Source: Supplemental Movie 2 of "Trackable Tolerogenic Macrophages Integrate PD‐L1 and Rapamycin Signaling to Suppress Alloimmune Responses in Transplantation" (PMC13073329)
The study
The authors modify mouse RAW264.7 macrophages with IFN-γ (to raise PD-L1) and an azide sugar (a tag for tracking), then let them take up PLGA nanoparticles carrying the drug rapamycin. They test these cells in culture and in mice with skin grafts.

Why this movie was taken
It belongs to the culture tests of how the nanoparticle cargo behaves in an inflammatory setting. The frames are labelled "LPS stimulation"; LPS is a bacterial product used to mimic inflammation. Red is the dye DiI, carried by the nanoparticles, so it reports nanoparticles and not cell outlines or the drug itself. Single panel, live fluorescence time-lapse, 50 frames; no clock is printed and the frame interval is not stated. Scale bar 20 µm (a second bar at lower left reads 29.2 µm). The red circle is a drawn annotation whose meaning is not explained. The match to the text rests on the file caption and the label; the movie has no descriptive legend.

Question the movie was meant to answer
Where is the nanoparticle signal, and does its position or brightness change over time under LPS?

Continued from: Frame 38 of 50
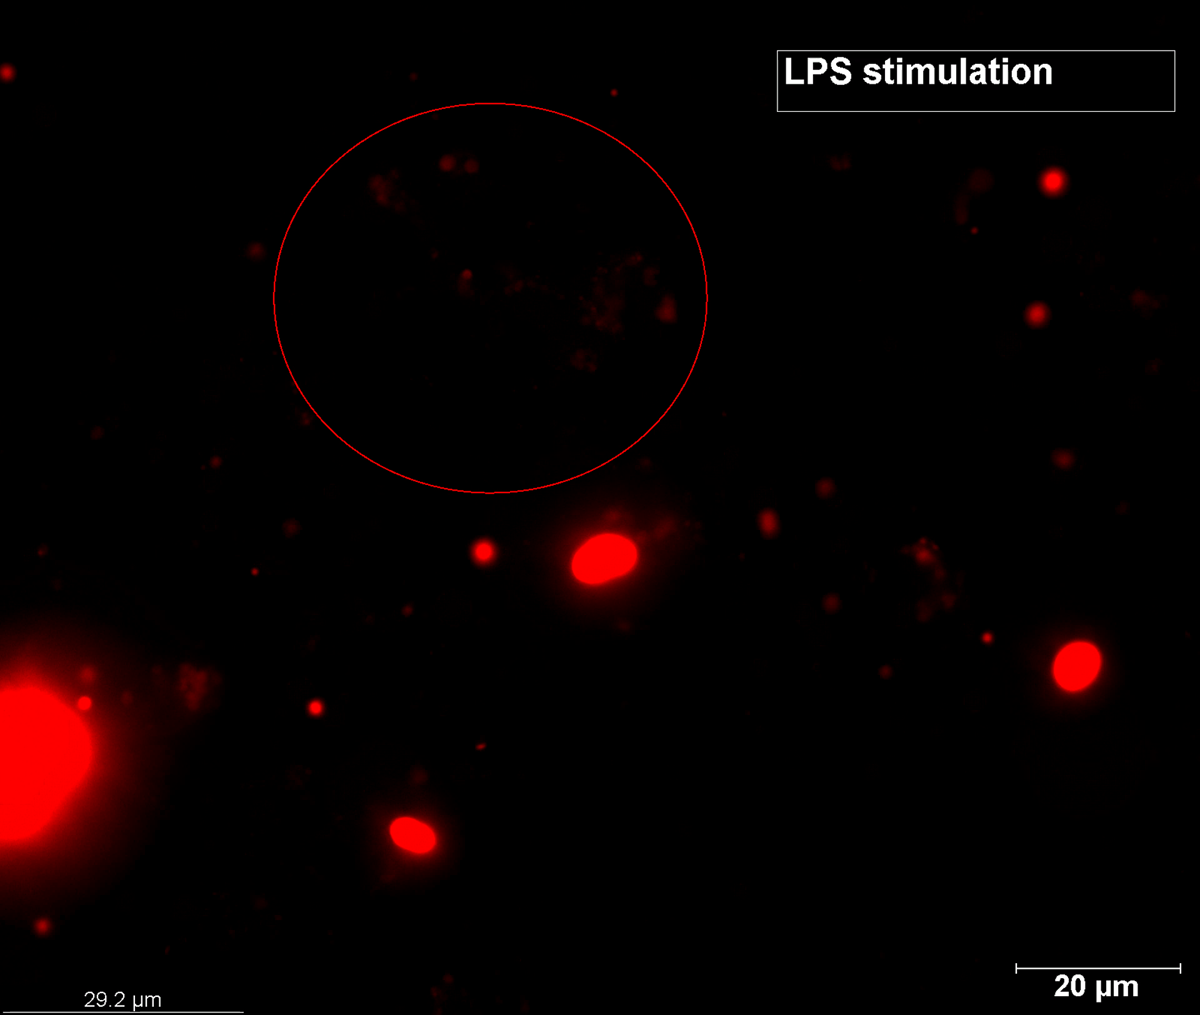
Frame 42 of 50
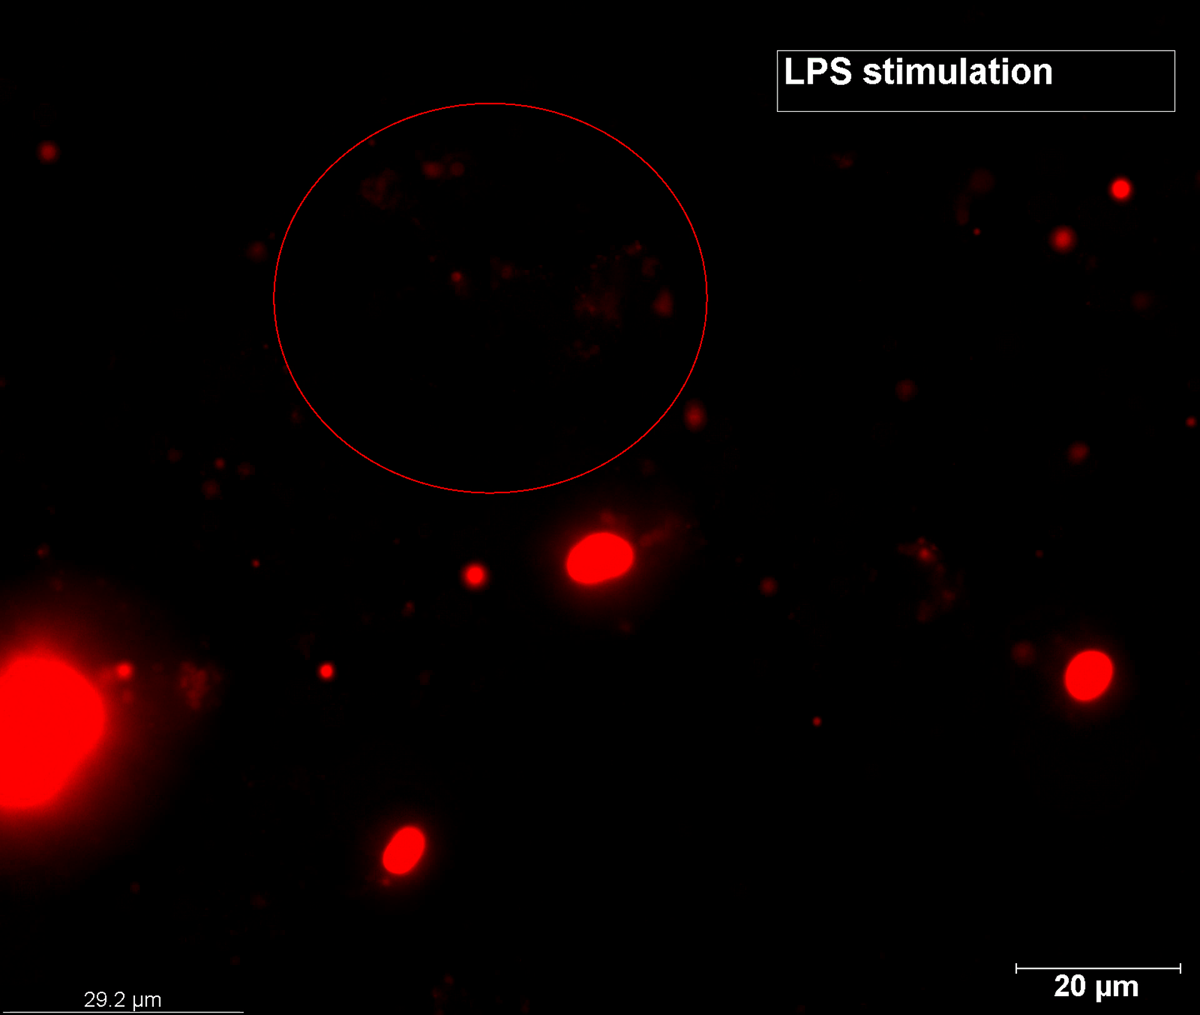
The spread macrophage's two cargo groups move farther apart, from about 11 µm before this stretch to nearly 14 µm now. The row near the cell junction gathers toward that corner while the other group stays at the far edge, as the cell and its neighbours shift. Vesicle transport and cell reshaping both remain possible.

The very large body has stopped advancing steadily and shifts back and forth: its margin retreats about 1.5 µm, advances about 3–5 µm as the body rises nearly 4 µm, then slips back. The macrophage ahead remains in place and the exposed height stays near 18 µm, fitting a loose mass that rocks without clear cargo loss. The bright dots between it and that macrophage are separate spheres and are not evidence of shedding.

The lower-left deposit tumbles through flat and upright orientations with only about 2 µm net displacement, held against a rounded macrophage, so contact with that cell probably confines it.

Free clumps still wander: the two-lobed one travels about 16 µm back to the circle's edge, and two bright dots on the right approach and part without merging. Release under LPS remains undemonstrated.

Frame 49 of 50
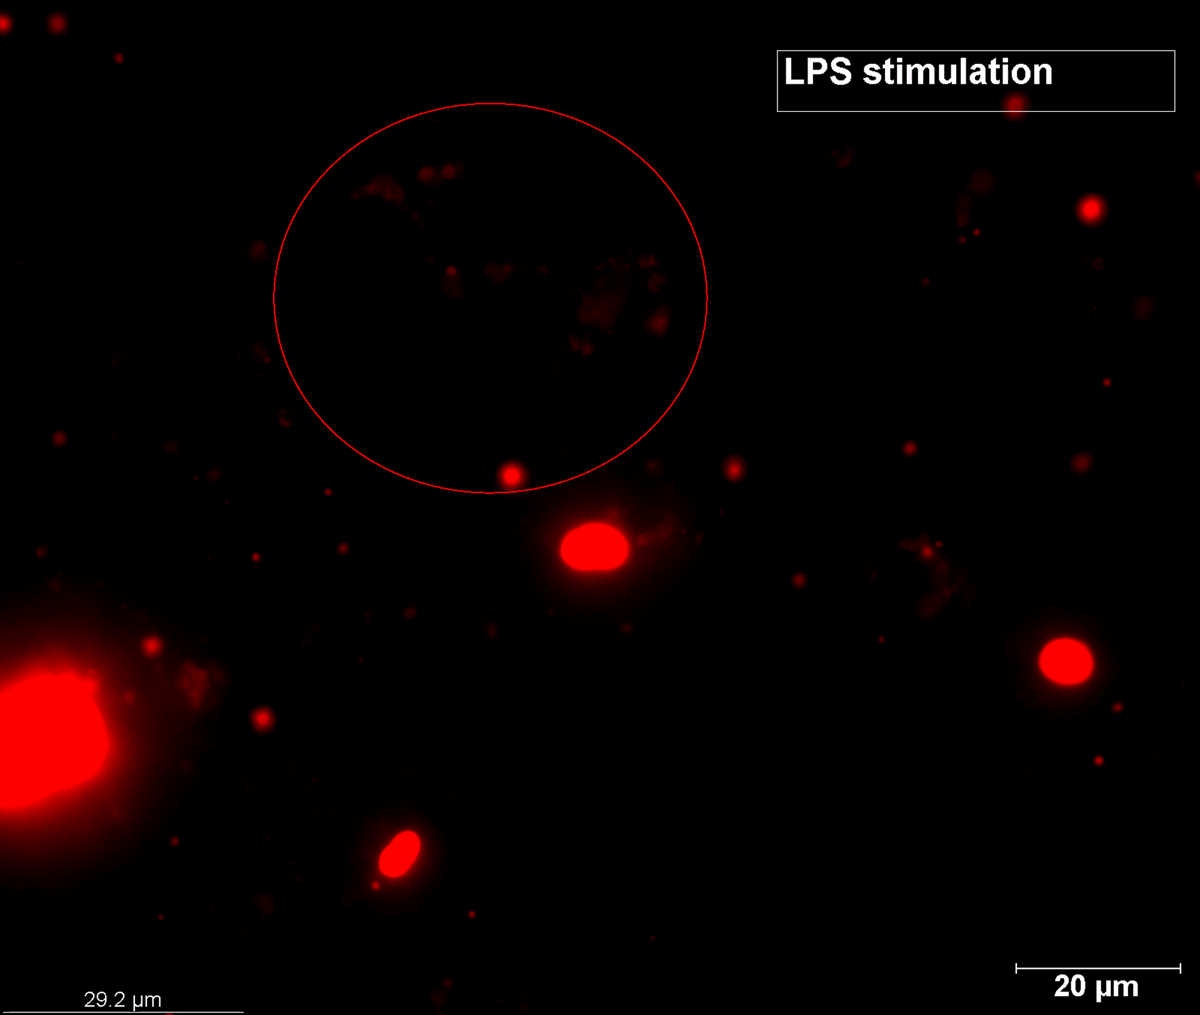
Cell-held and free cargo remain separate populations, with no demonstrated release under LPS. In the spread macrophage, the vesicles near the cell junction draw into a compact cluster while the opposite group, after shifting up to about 3 µm, stays at the far corner. The granular neighbour keeps its own puncta. The sphere group at the rim of the macrophage near the upper edge of the cluster stays outside the cell, so it has attached for many frames without visible uptake.

The right deposit moves about 4 µm toward the field centre by frame 45, then wobbles and turns flat, so it is only loosely held. A dim sphere beside it moves along its lower side and then away; it can be followed as a separate body from before the contact, so it was not shed.

The central and lower-left deposits show a slight waist. The lower-left one has two compartments in bright-field, fitting a joined or lobed body rather than a cell breaking up. The very large body rocks without advancing much.

One bright clump wanders about 13 µm to the circle's lower edge, coming from the medium. On the right, a dot travels about 17 µm away from its former neighbour.

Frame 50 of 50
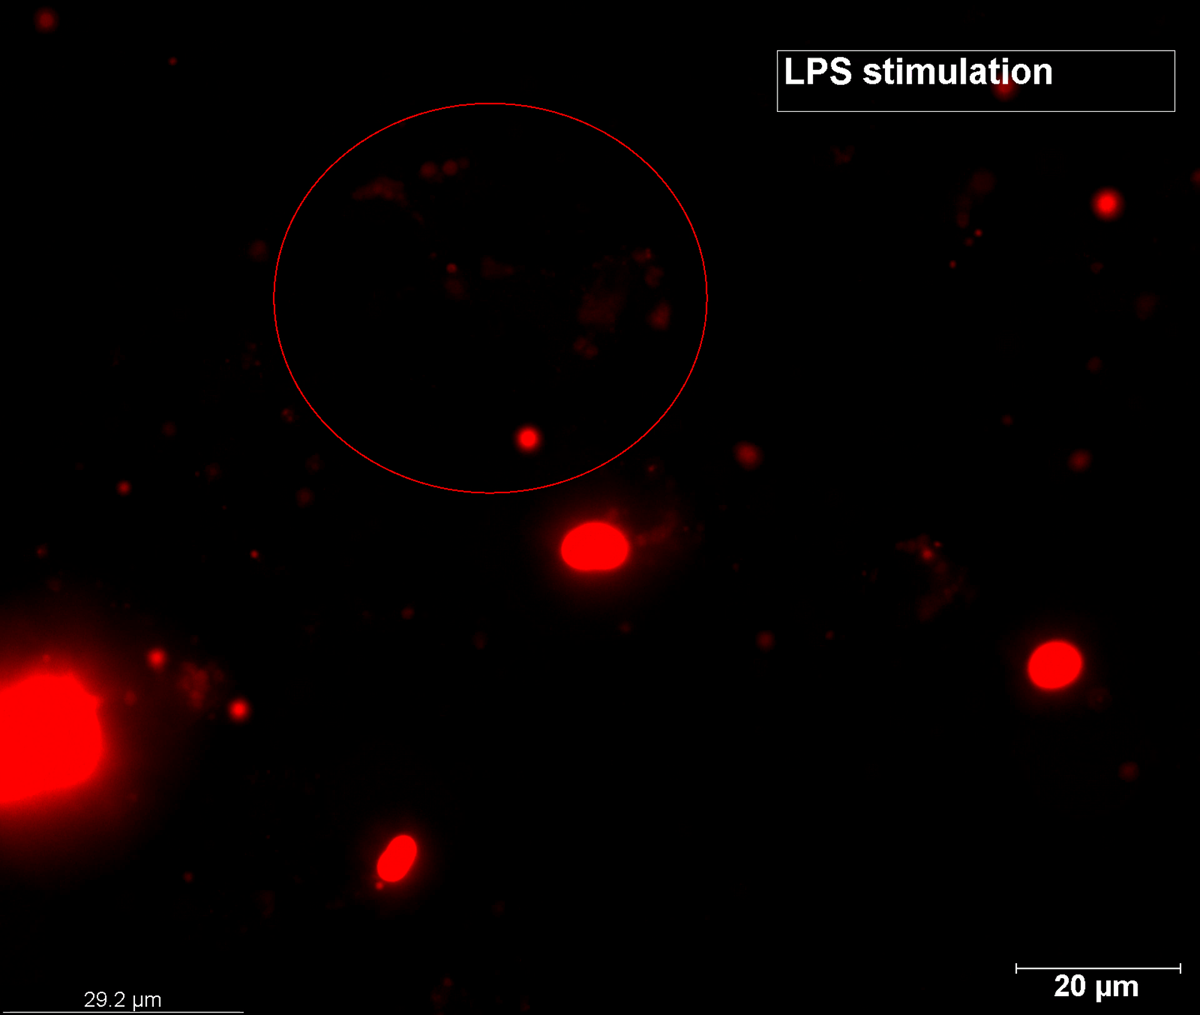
The cargo ends the movie as it has behaved throughout, with free spheres wandering and cell-held vesicles staying with their macrophages. In this single interval the bright clump moves about 5 µm from the circle's lower edge into its interior, but bright-field places it over a cell-free gap beside the clustered macrophages. Signal inside the circle can therefore be a passing clump rather than cell-held cargo. The faint puncta shift by less than about 1 µm; in the spread macrophage they end as two groups about 15 µm apart, at the cell junction and the opposite corner.

The right deposit shifts about 1.4 µm and tilts, supporting its loose hold. The lower-left one keeps its waist, with a small dot where it meets its macrophage. A clump near the very large body moves about 3 µm toward it, the opposite of shedding.

Overall, position changes but no sustained loss of brightness is evident. Saturation could hide modest losses, and DiI cannot show whether rapamycin escapes. The paper's unstimulated field also has free spheres and moving cell-held vesicles, so neither is specific to LPS, and single fields cannot show whether LPS changes their rate.

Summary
In macrophages generally, engulfed particles enter endosomes and acidic lysosomes, where PLGA slowly hydrolyses; LPS activates these cells through TLR4. Here only DiI-labelled cargo is visible, but the paper's bright-field movie of the same field supplies the cells. Time is known only by frame number.

From frame 1 the cargo forms faint patches inside macrophages, free spheres or clumps, and three saturated bodies outside the cells. The patches stay with their cells, yet they rearrange: in one spread macrophage of the circled cluster, vesicles split into a group near the cell junction and a group at the opposite corner, about 8 µm apart at frame 22 and 15 µm at frame 50. A cell-associated punctum creeps about 7 µm to the junction by frame 15. The free clumps wander 10–20 µm with reversals, mainly by diffusion. The deposits rock: the right one travels about 11 µm by frame 8, and the lower-left one ends about 7 µm from its start while touching a rounded macrophage. A very large refractile body enters by frame 29, advances by frames 36–38, then rocks. No deposit clearly breaks up or sheds cargo.

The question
The movie answers this partly. Nanoparticle signal lies in vesicles within macrophages, in free spheres, and in saturated extracellular bodies whose composition is untested (frame 1). Its position changes: spheres wander throughout, vesicles redistribute within cells (frames 15–50), the right deposit shifts early (frames 1–8) and late (frames 42–50), and the very large body enters (frames 29–42).

No sustained loss of brightness is evident. Faint signal in the circle fluctuates and ends somewhat higher, partly because spheres settle on a cell there. Saturation and focus could hide modest changes, and the added signal at the left is a body entering view. The unstimulated field also has free spheres and moving cell-held vesicles, so these are not specific to LPS. One field per condition and no drug signal cannot establish an LPS effect or rapamycin release.

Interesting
1. Cargo sorts toward opposite sides of one macrophage (frames 22–50). In other work, LPS-activated macrophages gather endolysosomes around the centrosome (PMC10354229) and turn them tubular (PMC6913987); here the visible cargo separates and stays punctate. Vesicle transport or flattening around the nucleus could do this. Confidence is high for the split, low for the cause. Test with LysoTracker, a microtubule marker and nocodazole, with and without LPS, in many cells.

2. A sphere group settles on a macrophage's rim around frames 23–28 and is still outside at frame 50. Contact without uptake suggests capture can be slow or incomplete for large clumps. Confidence is moderate, because the spheres could be resting in a fold. Test with z-stacks, a membrane dye and extracellular quenching.

3. The granular, rounded neighbour carries much of the circle's signal and stays pressed against the spread macrophage. Several other granular, collapsed-looking cells are present from frame 1, whereas the unstimulated field looks denser and healthier. Dying loaded cells could expose cargo to neighbours. Confidence is low, since the fields may differ in density or handling. Test with a viability dye and replicate fields followed from before LPS.

